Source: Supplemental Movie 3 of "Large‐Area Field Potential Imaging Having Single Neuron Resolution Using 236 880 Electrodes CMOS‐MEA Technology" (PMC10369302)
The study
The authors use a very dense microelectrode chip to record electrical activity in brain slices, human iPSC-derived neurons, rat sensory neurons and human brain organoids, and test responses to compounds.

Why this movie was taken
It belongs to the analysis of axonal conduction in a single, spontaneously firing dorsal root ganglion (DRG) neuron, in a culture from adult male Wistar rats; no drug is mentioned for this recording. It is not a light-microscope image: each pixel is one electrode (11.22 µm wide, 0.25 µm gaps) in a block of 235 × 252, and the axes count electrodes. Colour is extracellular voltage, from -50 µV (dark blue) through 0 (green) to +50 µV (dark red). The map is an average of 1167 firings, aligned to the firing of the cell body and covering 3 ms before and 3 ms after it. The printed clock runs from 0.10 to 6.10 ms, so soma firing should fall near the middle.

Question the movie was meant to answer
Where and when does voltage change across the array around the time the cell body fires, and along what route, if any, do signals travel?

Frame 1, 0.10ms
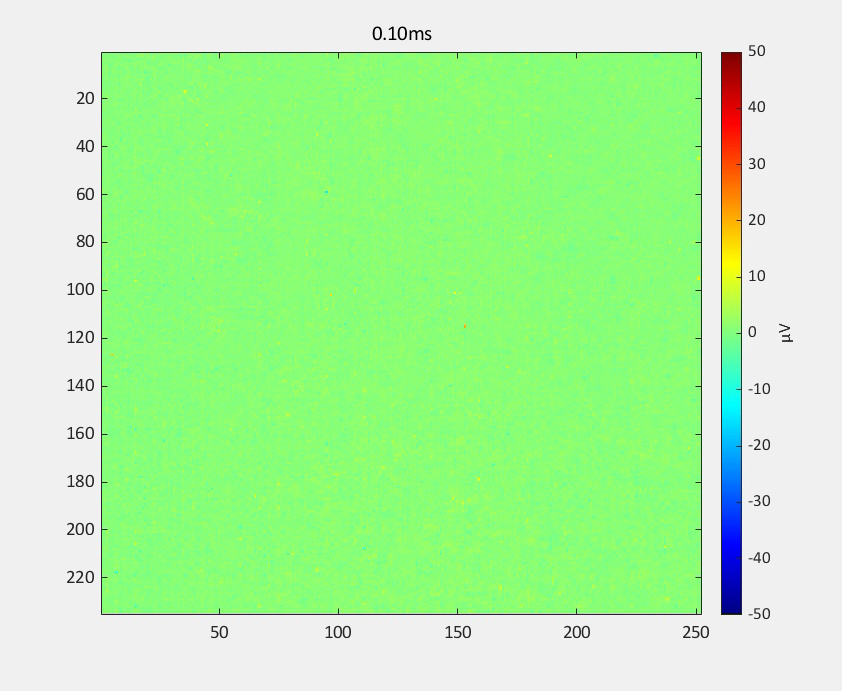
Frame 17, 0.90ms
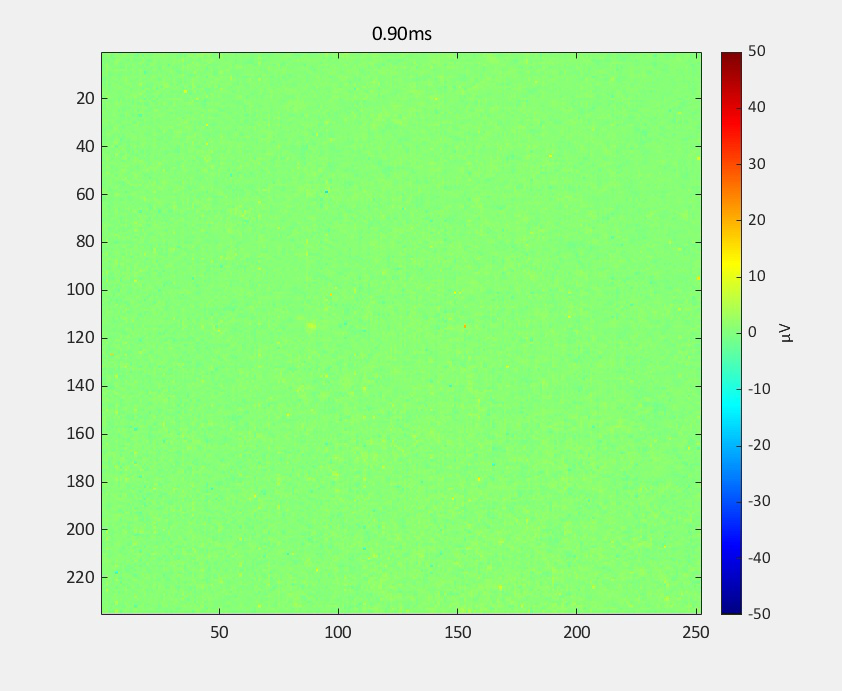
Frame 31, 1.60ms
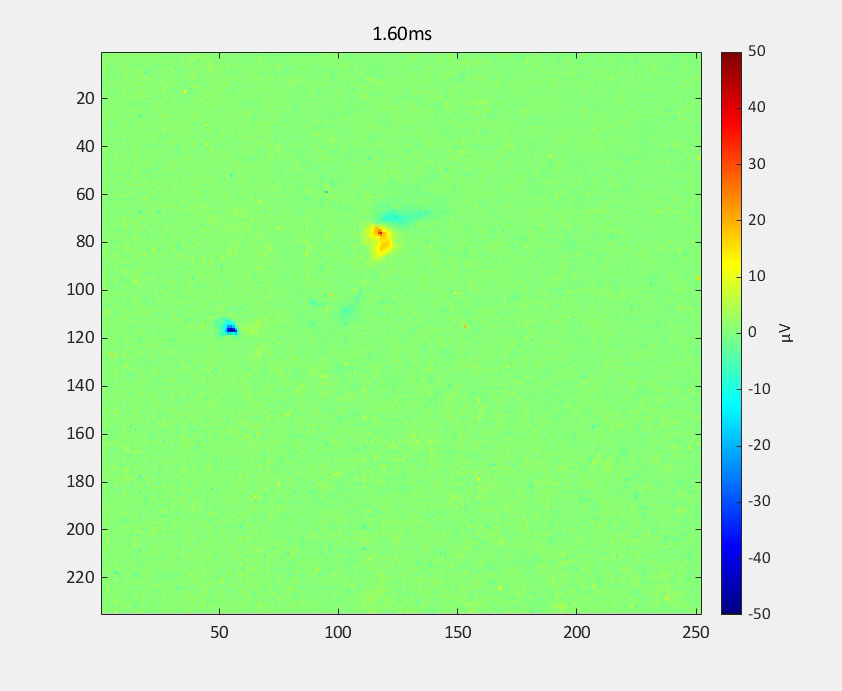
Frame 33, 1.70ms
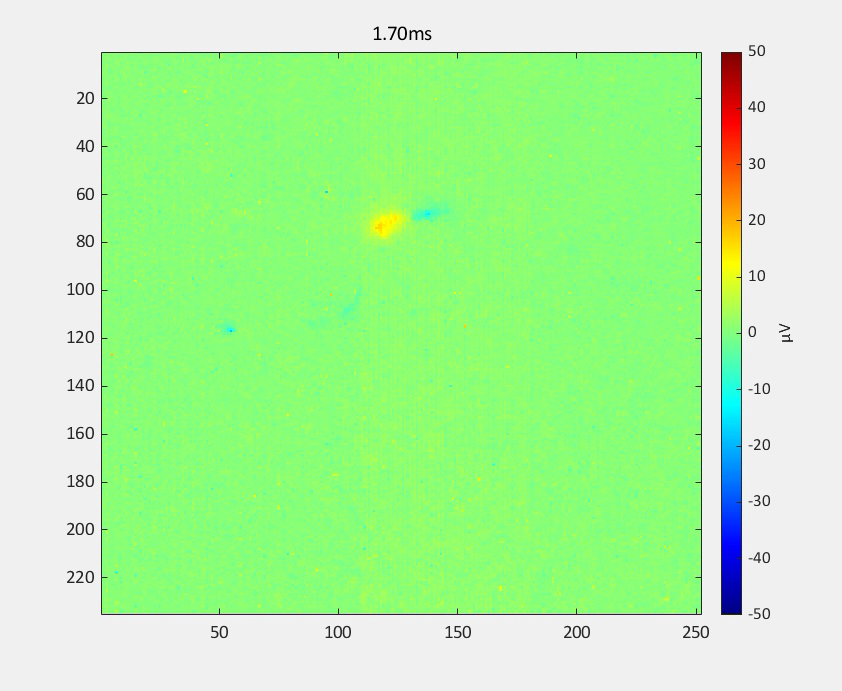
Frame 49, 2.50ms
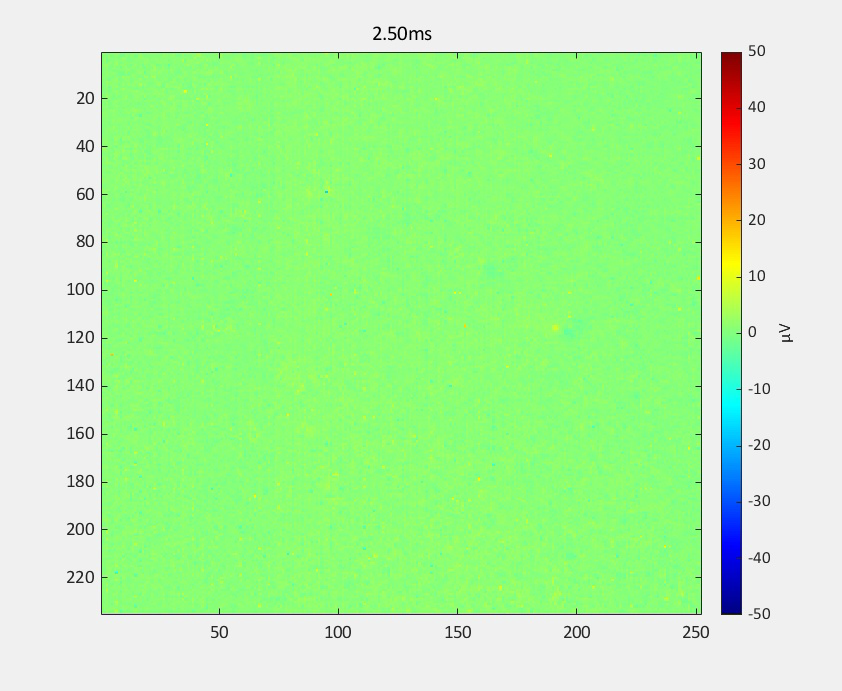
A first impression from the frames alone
Spike starts at a distal site beside a fork and close to two endings, far from the soma. Seen: the earliest signal appears there from about 0.7 ms with nothing leading into it. Activity then leaves it in opposite directions, about 1.3 mm or more from the soma. Established knowledge: injured or dissociated sensory neurons can fire ectopically, and sensory endings normally start spikes. Inference: the regrown distal arbor may have kept or rebuilt an initiation zone near its last branch point, rather than at the tip itself, since the ending is charged only later.

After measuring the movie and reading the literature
Nerve spike begins far out, beside a fork
In the one cultured rat sensory neuron filmed, the averaged signal that reaches the cell body before it fires starts about 2.2 mm away along the axon, in a small zone at or beside a fork, and leaves it both toward the cell body and toward the nearby endings; the paper already reports the distal start.

What could not be tested comes first: there is one neuron, one averaged map, no staining, no local drug and no single firings. The cause of the distal start is therefore open.

Sensory neurons normally start spikes at their outer endings. In this dissociated adult rat neuron, the average of 1167 soma firings shows a signal travelling to the soma before it fires and another travelling out afterwards. The first reader said that the first one begins beside the distal fork. In this neuron that holds.

The earliest detectable change on the arbor is near (88,114). It emerges at 0.7 ms (z 5.2) and peaks at 30 µV at 1.2 ms, and nothing earlier fits the arbor. Half-rise time then increases in both directions, from 1.07 ms at the site to 1.36 toward the main ending and 1.27 on the trunk. A passing spike should be preceded by a source. In the first pass 74 of 633 axon pixels lack one, 72 of them around this site; in the second pass 0 of 633 do. Timing jitter does not imitate the site signal. The signal lasts too briefly for a second cell body. Two limits remain: the source-free zone is about 0.2 mm wide, and the start cannot be placed on one side of the fork.

The two passes are probably two kinds of firing averaged together. They mirror each other in time and are only 0.72 ms apart at the stem, without slowing. Area ratios lie at 0.55-0.84 in 9 of 10 regions, near the 0.71 expected if the paper's 486 backward firings are separate from the other 681. The stem (1.15) does not fit, and some distal amplitude ratios (0.42-0.48) approach the rival value of 0.42, so this stays an inference.

The paper reports the main point. It describes and plots the backward conduction in Figure 9 and says it was initiated from the distal part of the axon, citing similar conduction in explants. In the passages read it does not mention the fork, the start short of the tip or the departure toward the endings. Ectopic and terminal firing of sensory neurons is established.

A retained or rebuilt initiation zone would fit. So would local damage, an unseen thin input or a contact from another cell. What is added here is a location, in one neuron, for a phenomenon already in the paper.

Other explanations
(1) Incoming spike on a thin or raised neurite: about 8%. For: the known axon is itself invisible between about x 172 and 195. Against: no leading source at the site and a gradual local build-up. (2) Second neuron with its soma at the site: about 3%. Against: the real soma keeps a sink tail for about 1 ms, the site is back to baseline within about 0.2 ms, and the second pass crosses it like axon. (3) Synaptic or ephaptic trigger at that spot from another cell: about 10%; not testable in an average aligned on one soma, and compatible with a local start. (4) One spike echoing at the soma every time: about 10%. For: same route, near-zero turnaround, low amplitude ratios in some distal regions (0.42-0.48). Against: 0.72 ms interval, no slowing, area ratios above 0.42. (This concerns the mixture, not the distal start.) (5) Averaging or display artefact: under 3%; tick marks and hot pixels stay put, jitter was simulated and fails. (6) Start at a tip: under 5%; the main ending peaks 0.4 ms after the site and the short branch rises 0.18 ms after it. (7) Local damage or electrode-surface contact making that spot excitable: not testable; a cause of the local start, not an alternative to it.

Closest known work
Nearest, opened: PMC10369302, the source itself. Same neuron, same distal start; left over is only the location at or beside the fork, short of the endings, the departure both ways, and the mixture inference. PMC9166549 (opened; commentary on Nascimento et al. 2022): sensory neurons normally start spikes at peripheral terminals, and a proximal ankyrin-G/Nav1.7 segment drives spontaneous activity after injury; the site there is near the soma. PMC5468463 (passages read): model nociceptor whose terminal tree fires spontaneously without terminal Kv7; simulated, not recorded. PMC9058065 (part opened): dense-array maps of conduction in cultured DRG axons; no distal start in the part read. PMC11069434 (passages read): spikes starting in distal axons of cortical interneurons; other cell type. PMC7845021 (abstract only): antidromic spikes in meningeal sensory fibres. PMC7928449 (abstract only): cultured adult DRG neurons form aberrant synapses, relevant to a triggered start. PMC3035427 (Ma and LaMotte, multiple ectopic sites) was unavailable; the explant paper, ref 41, was not identified, so prior reports of fork-side starts cannot be ruled out.

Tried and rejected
Precursor into the site: none above about 1.7 µV after smoothing, but silent gaps in the known axon make this weak. Timing jitter as cause of the early foot and missing source: simulated, does not fit at the site; at (95,107), further from the start, it fits well (6% residual), as a travelling spike should. Soma-like waveform at the site: rejected. Soma echo: disfavoured, not excluded. Side of the fork: unresolved. A small patch only: narrowed, since the source-free zone is about 0.2 mm wide. Second DRG axon in other movies: none. Polarity: on the trunk blue leads and red follows, the reverse of the organoid movie, so red was read as sink; the paper calls the leading negative phase the sink, a disagreement over labels that does not change the order of events.

